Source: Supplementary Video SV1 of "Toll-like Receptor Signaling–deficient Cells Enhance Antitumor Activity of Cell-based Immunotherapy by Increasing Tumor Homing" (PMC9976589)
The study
The authors use mouse mesenchymal stromal cells (MSCs) as carriers of an oncolytic adenovirus (ICOVIR-5) against tumours, and compare wild-type carriers with carriers lacking Toll-like receptor signalling (such as TLR4 or MyD88 knockouts), in culture and in mice.

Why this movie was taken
It is the wild-type case of a two-well insert (gap) assay. Adipose-derived wild-type mouse MSCs infected with the virus (OAd-MSC WT, 35,000 cells) were seeded in one well, on the right, and CMT64 mouse lung carcinoma cells (75,000 cells) in the other, on the left. After 24 h the insert was removed, leaving a cell-free gap, and the cells were followed for 24 h. The greyscale image appears to be transmitted light, with no fluorescent marker. Coloured dots and lines are manual tracks of individual OAd-MSCs, added in ImageJ; the colours only tell cells apart. Frame interval and scale are not given.

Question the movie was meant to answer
How do individual wild-type OAd-MSCs move over 24 h when tumour cells lie across the gap (path, distance, speed, direction), for comparison with the knockout carriers?

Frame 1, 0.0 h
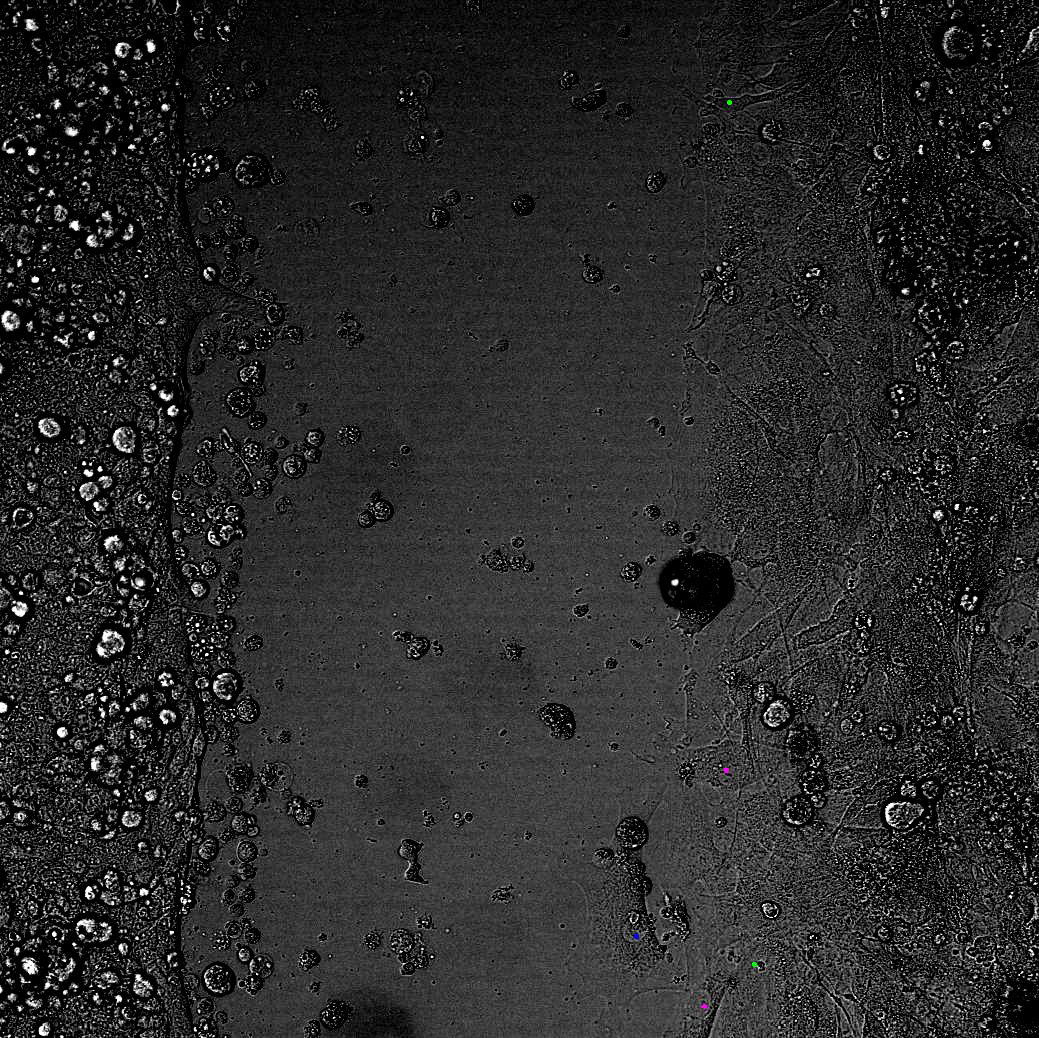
Two cell populations face each other across a strip of bare substrate. The CMT64 carcinoma cells form a crowded epithelial sheet with a sharp, nearly continuous margin; many rounded, refractile cells lie on it, probably dividing, loosely attached or dying. Opposite them, the infected mesenchymal stromal cells are thin and widely spread, with long overlapping processes typical of fibroblast-like cells, and their front is ragged.

MSCs generally crawl by pushing out actin-rich lamellae, gripping the matrix through integrins and pulling the rear forward with myosin. Tumour-derived chemokines and growth factors can bias that crawling, and Toll-like receptors, signalling largely through MyD88, can change both motility and the response to virus. The experiment asks how far, how fast and in which direction wild-type carriers travel. Free space alone also draws edge cells outward, so movement toward the tumour would not by itself prove chemotaxis.

At this starting point the gap is still open, holding only scattered rounded cells and fragments, probably shed by both populations or left when the insert was removed. The five marked MSCs sit at or near their front and have no paths yet. One, low in the field, already spreads a broad granular body ahead of its neighbours. Infection itself cannot be read without a viral marker.

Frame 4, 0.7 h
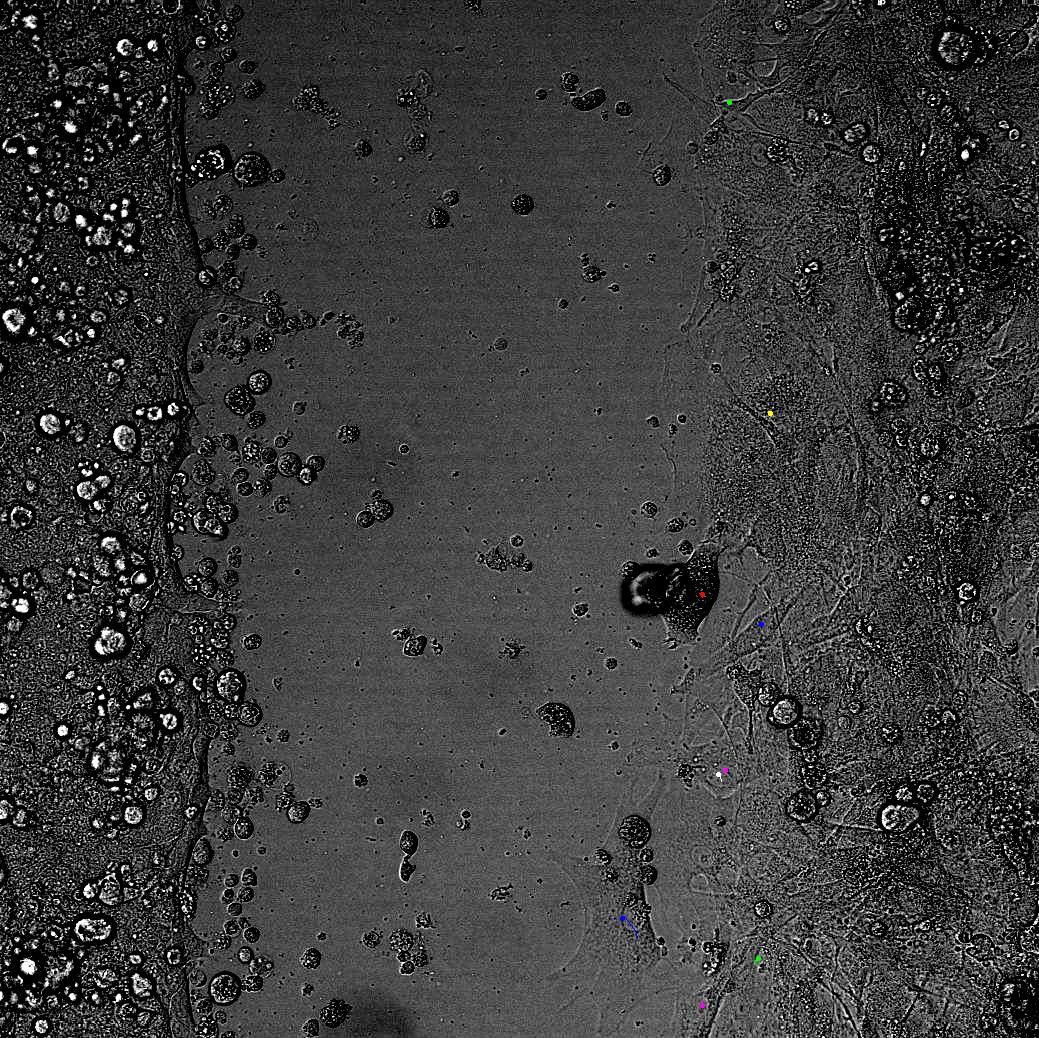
The MSC edge is beginning to explore the gap, mostly by extending processes rather than moving cell bodies. The lone leader low at the front has made the clearest move: its short track runs obliquely into the free space, while a thin, fan-like lamella and pointed processes reach beyond its granular body. This fits actin-driven protrusion with new adhesions, although slightly sharper focus may exaggerate the newly visible lamella. Most other marked MSCs have hardly moved, and more of them are now being tracked. Farther up, slender processes from edge cells run mainly along the border, probing without a clear tumour-directed bias.

Midway along the front, a dark spherical body stays put until 0.4 h, then shifts toward the gap, uncovering a spread, marked cell beneath. It may be a loosely attached rounded cell or a droplet, so its shift should not count as MSC migration.

The CMT64 margin barely advances, but it puts out another narrow projection, showing that tumour cells are probing the gap too.

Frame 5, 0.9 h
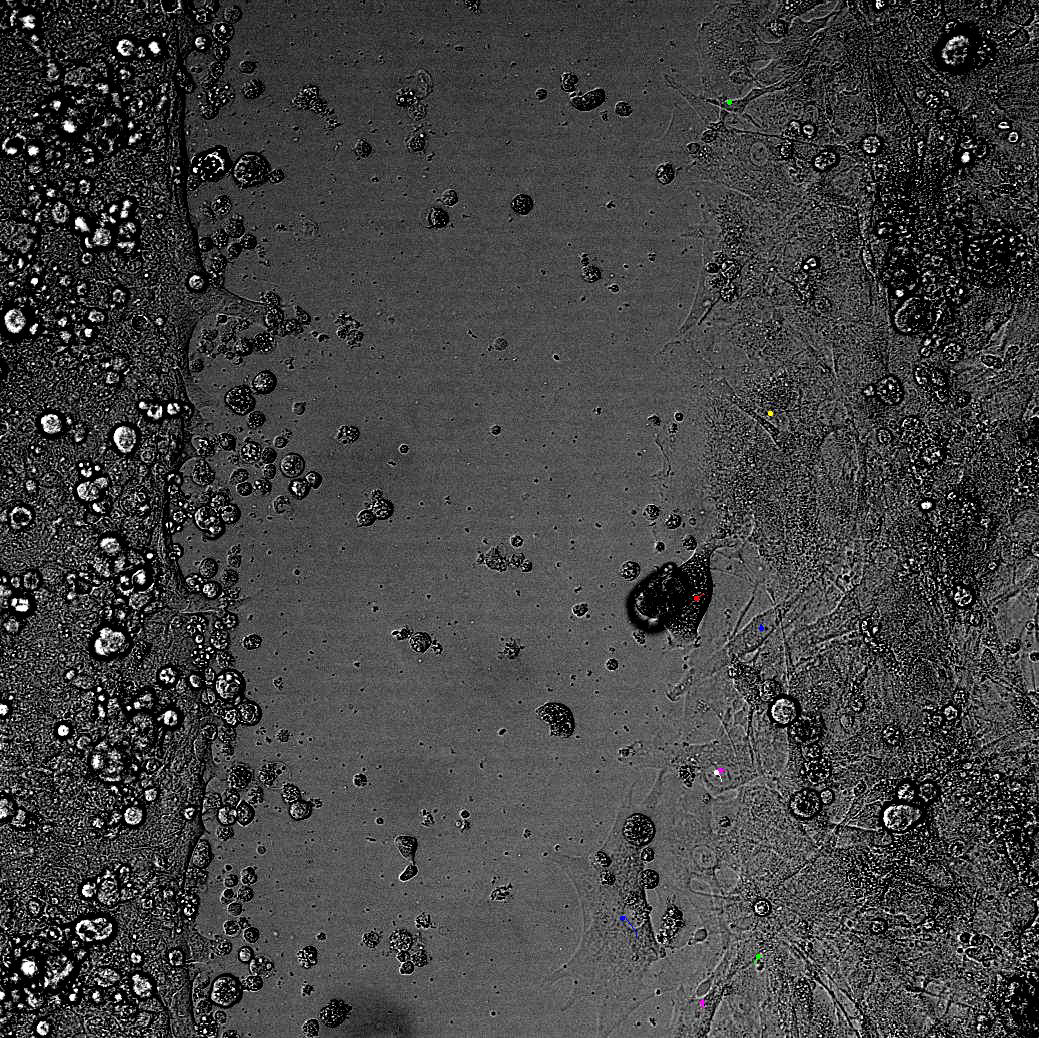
The MSC front is still probing rather than advancing: over these roughly 12 minutes edge cells remodel their processes while most marked cell bodies stay within tracking error. Midway down the front, one process now ends in a broader, blunter tip slightly farther into the gap. Higher up, a slender process also reaches a little farther, while a fine one below it looks shorter. Such extension and withdrawal suggests actin-driven protrusions that only sometimes form lasting adhesions.

The clearest body movement is in the marked cell beside the dark sphere. Its rear margin and track point both shift slightly toward the gap, consistent with myosin-driven retraction, although the sphere tilts too and may be tugging on it or being carried.

The low leader pauses but keeps its fan-like lamella. A granular clump now lies beside it, probably drifted, so this is not migration. The CMT64 margin is essentially unchanged.

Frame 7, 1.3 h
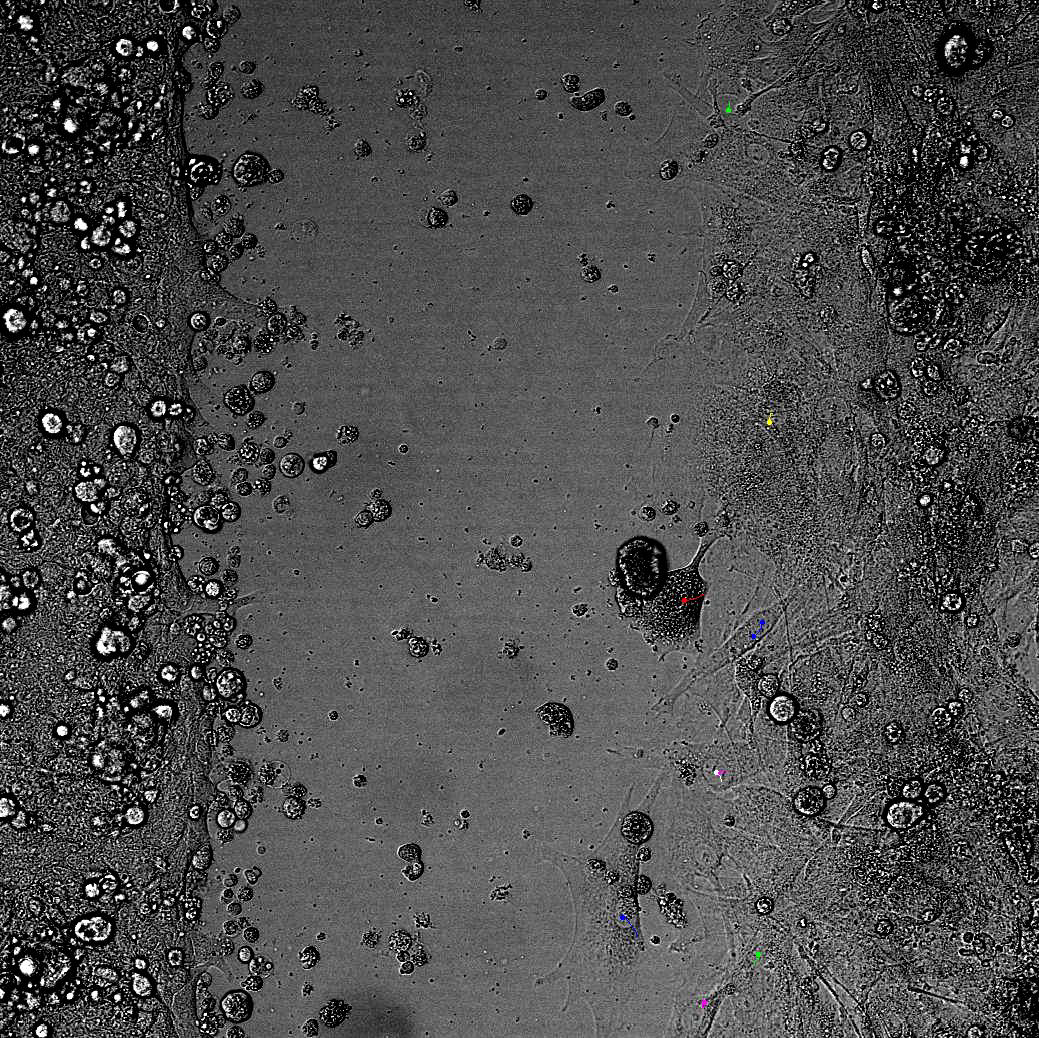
The marked MSC beside the dark sphere has moved from probing to crawling. Its body advances into the gap over both intervals, spreading a broad granular front with a ragged, spiky margin, while its rear edge follows and a trailing process, still joined to the MSC layer, is drawn thinner. This fits actin-driven protrusion ahead and myosin-driven contraction against a rear adhesion that has not yet released. The sphere shifts mainly along the front while the cell spreads away from it, so passive carriage, raised earlier, is now less likely.

Just behind it, a spindle-shaped marked MSC shifts obliquely gapward along its long axis, its slender process reaching into free space, suggesting an established polarity. Two upper marked cells instead drift slightly along the border, so direction is not shared.

The low leader's track point stays put, but its rear tip retracts and its lamella reaches a little farther, probably preparing another step. The CMT64 margin puts out small lamellae with little net advance.

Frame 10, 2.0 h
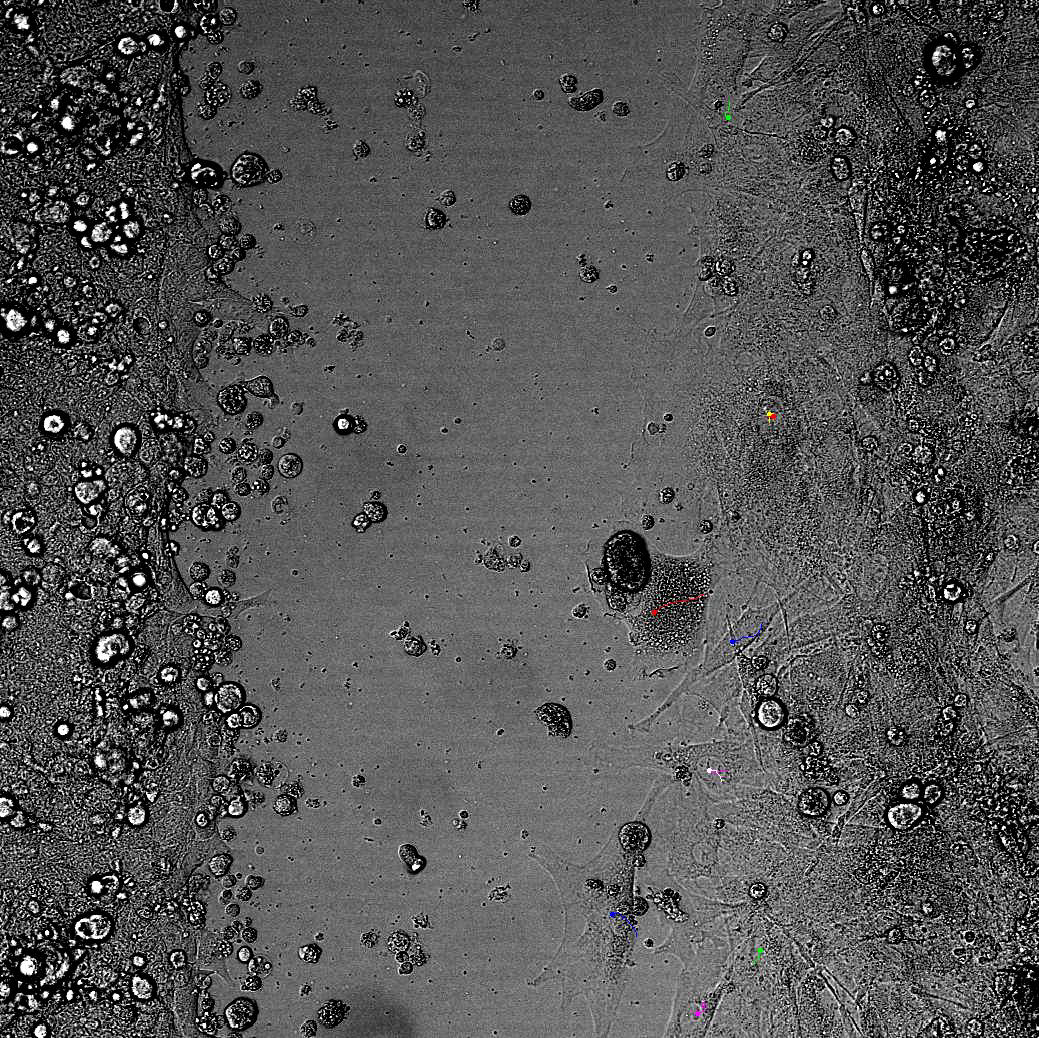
The marked MSC beside the dark sphere now advances mainly by spreading and moving its interior forward. Its front pushes modestly into the gap and its track point moves farther, while its rear margin hardly follows. By 2.0 h its narrow tail is no longer distinct, and the cell looks paler and less sharply rimmed. It has probably flattened as new front adhesions formed and the tail was released or absorbed. The sphere moves gapward with it this time, so passive carriage, downplayed earlier, remains possible.

The spindle-shaped MSC shows sustained polarity: its leading process lengthens obliquely into free space at each step as its body follows. The low leader inches gapward behind a broad lamella, still stretched between long processes, probably limited by its adhesions. Other marked MSCs move little, some along the border. The CMT64 margin shows little net advance, so these few MSCs are crawling well before any contact with tumour cells; whether tumour signals guide them remains unresolved.

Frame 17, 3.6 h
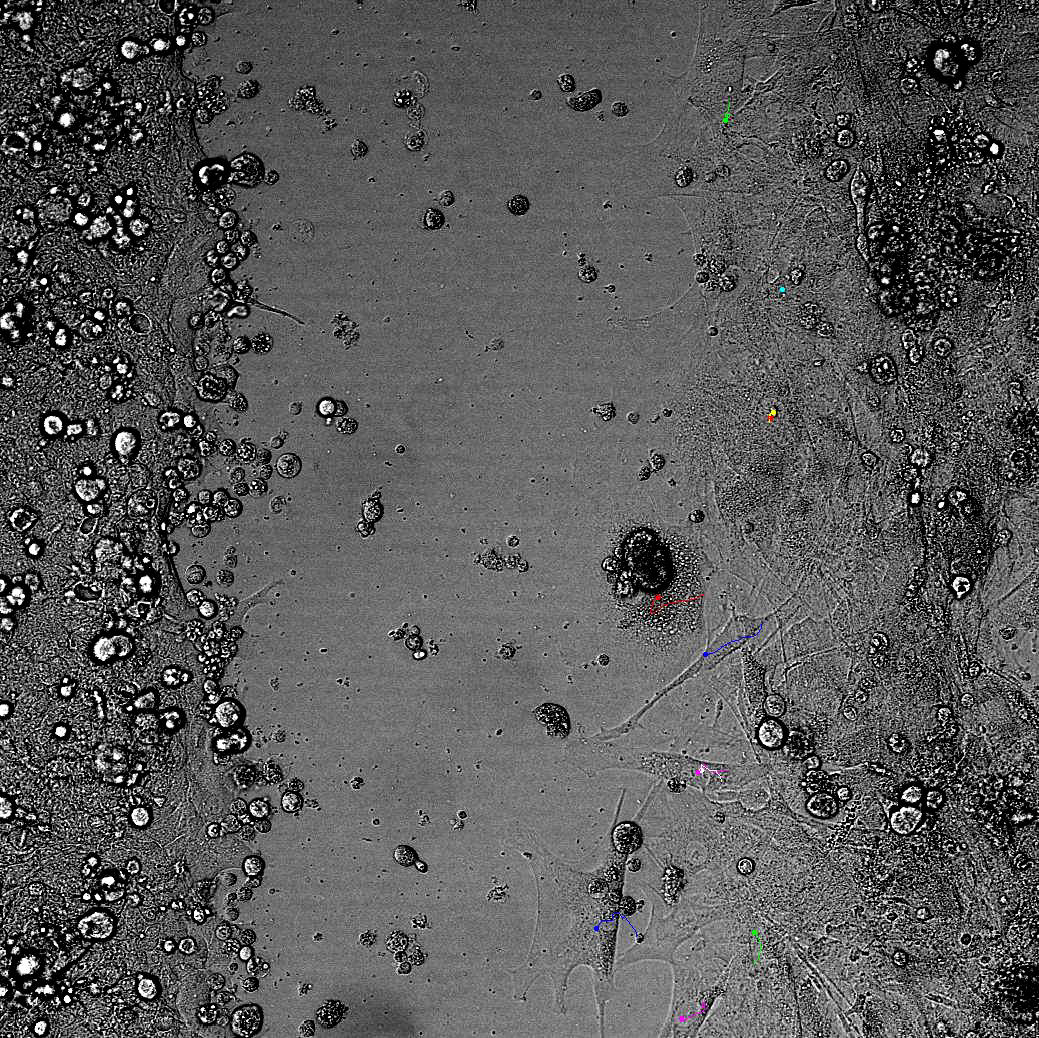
The MSC front is now dividing into cells that keep their polarity and one that loses it. The spindle-shaped MSC persists: its body slides steadily and obliquely into the gap while its leading process lengthens and becomes better defined, consistent with protrusion and traction along one stable axis. The marked cell below it also elongates gapward, though its body moves less.

By contrast, the cell beside the dark sphere stops advancing. From about 2.5 h its track point turns back slightly, and the sphere then shifts back over it. By 3.6 h a granular skirt surrounds the sphere, so the cell has probably lost its dominant front and spread more evenly. The sphere probably rests on it, but its overlap makes the track point less certain.

The low leader resumes its advance behind a broad, spiky lamella, whereas another marked cell nearby moves along the border. At the CMT64 margin, a flat projection gives way to rounded cells and a thin spike, suggesting local retraction, with little net advance.

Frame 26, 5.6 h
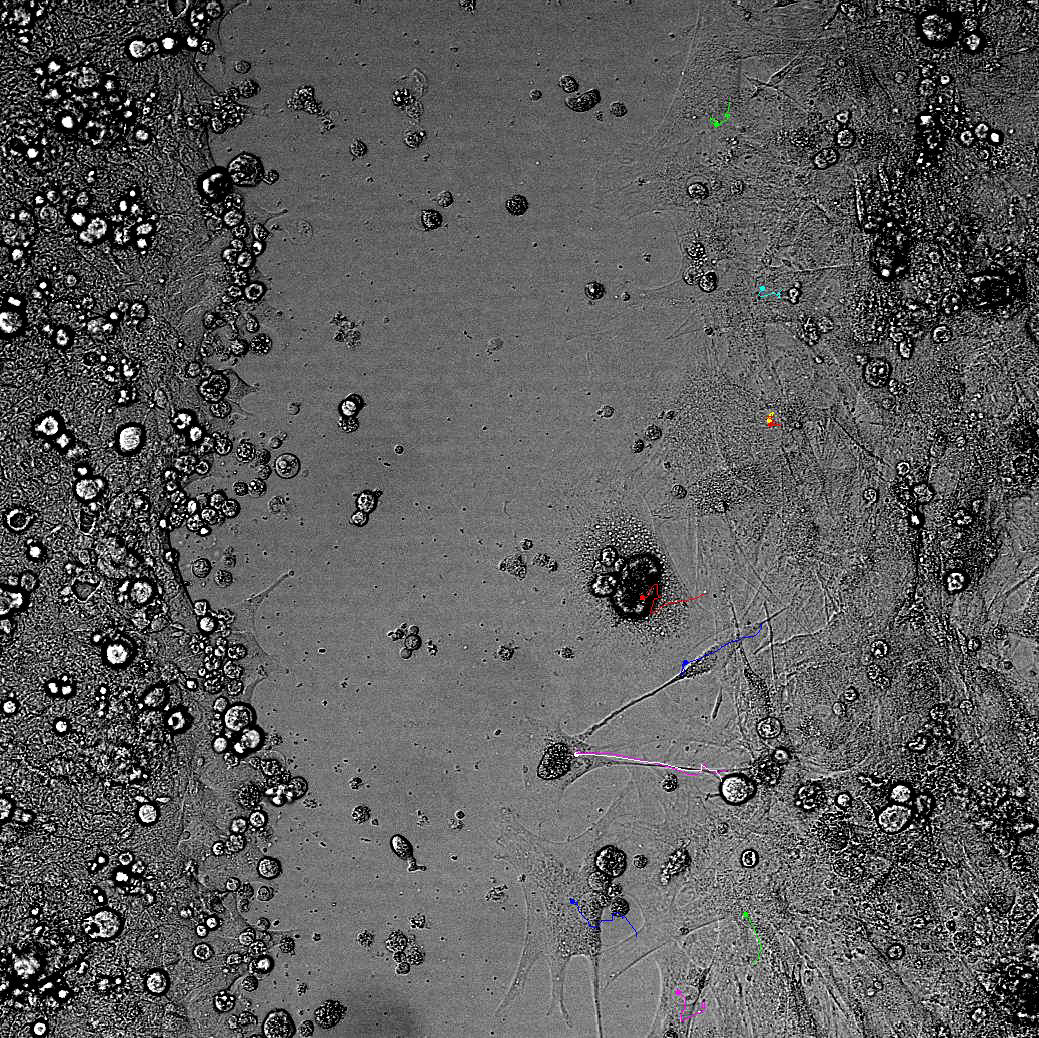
The marked MSC below the spindle-shaped cell switches from elongating to fast translocation, becoming the clearest traveller. Its front slides gapward from 3.6 h, and after about 4.5 h its interior moves faster, catching up with the front and leaving a long, thin tail. This fits strong front adhesion, with myosin contraction pulling the body forward while the rear lags. A bright rounded cell near the tail also shifts gapward, perhaps dragged.

Ahead, a dark granular body stays where it was until about 3.6 h. Only when the spindle-shaped MSC's process reaches it, at about 3.8 h, does it reshape and shift toward that tip, and the traveller's front meets it by about 4.7 h. Contact therefore comes before its movement, so the MSCs are probably pulling it; they may also be anchoring to it, so contact rather than tumour signals could be steering them locally. The spindle-shaped MSC advances more slowly, then stalls as its process narrows into a straight, probably tense strand.

The low leader still advances obliquely. The cell beneath the dark sphere wanders without net progress as its granular skirt redistributes, supporting lost polarity. The CMT64 margin extends more small lamellae, but the gap remains open.

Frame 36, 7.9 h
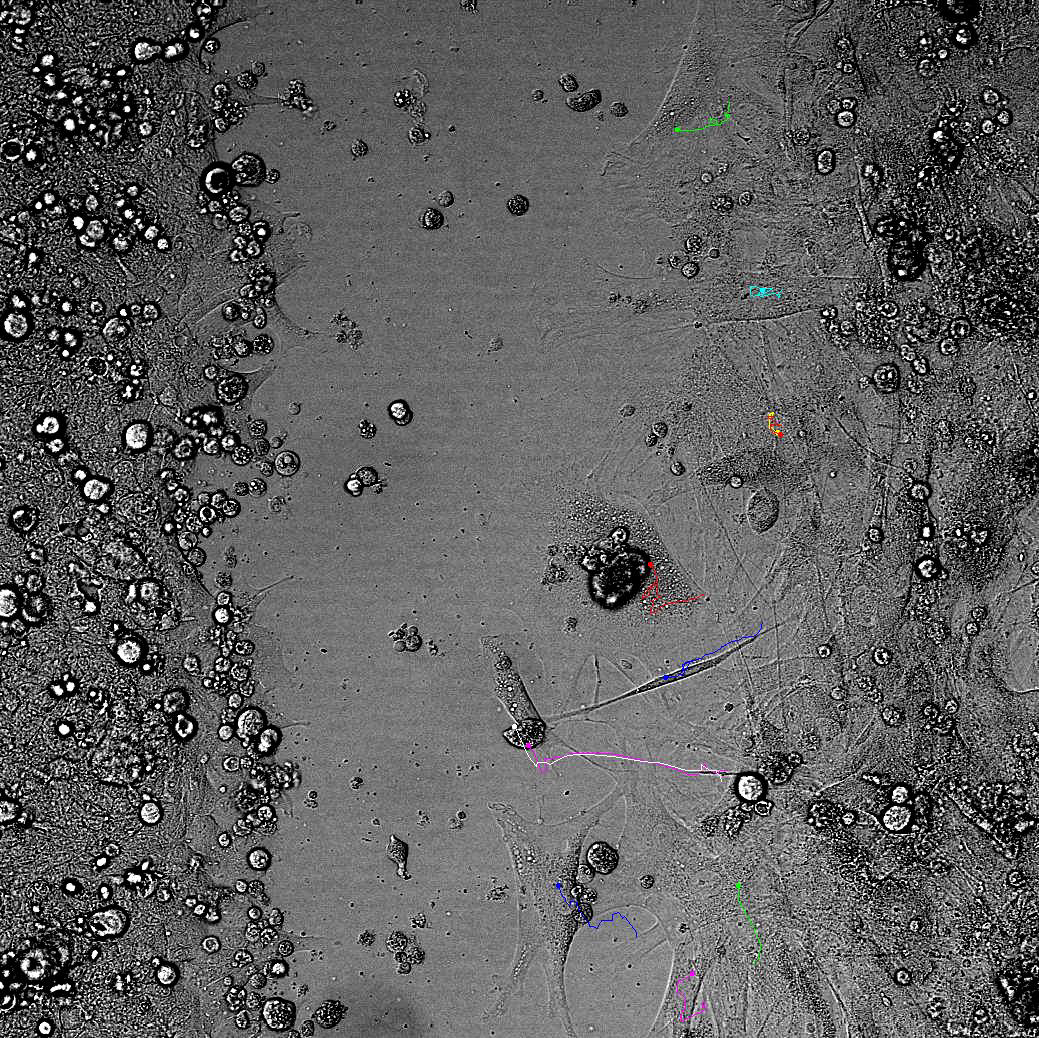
The leading MSC traveller trades its straight run for a turn. After 5.6 h its body slows sharply beside the dark granular body, its tail still stretched straight back to the MSC layer. New protrusion comes first: from about 6.1 h a thin lamella probes along the front, and from about 7.2 h granular cytoplasm fills it into a lobe as the tail thins and slackens. By 7.9 h the cell is elongated in that new direction. The cell has thus probably set its new axis before the rear adhesion weakened and let the body follow. The dark body moves with it, supporting attachment, and the spindle-shaped MSC's process still reaches this cluster as its body creeps forward, so local contact and tension may be steering both.

Higher up, a marked MSC that had drifted along the border moves gapward, mostly after 6.7 h, behind a pointed, spread front. The low leader narrows into two long arms and advances only slightly. The cell under the sphere becomes angular, tapering toward the MSC layer, perhaps regaining polarity, but its track runs along the front.

CMT64 cells extend more thin projections, yet the gap remains open. Directions still vary among the carriers.

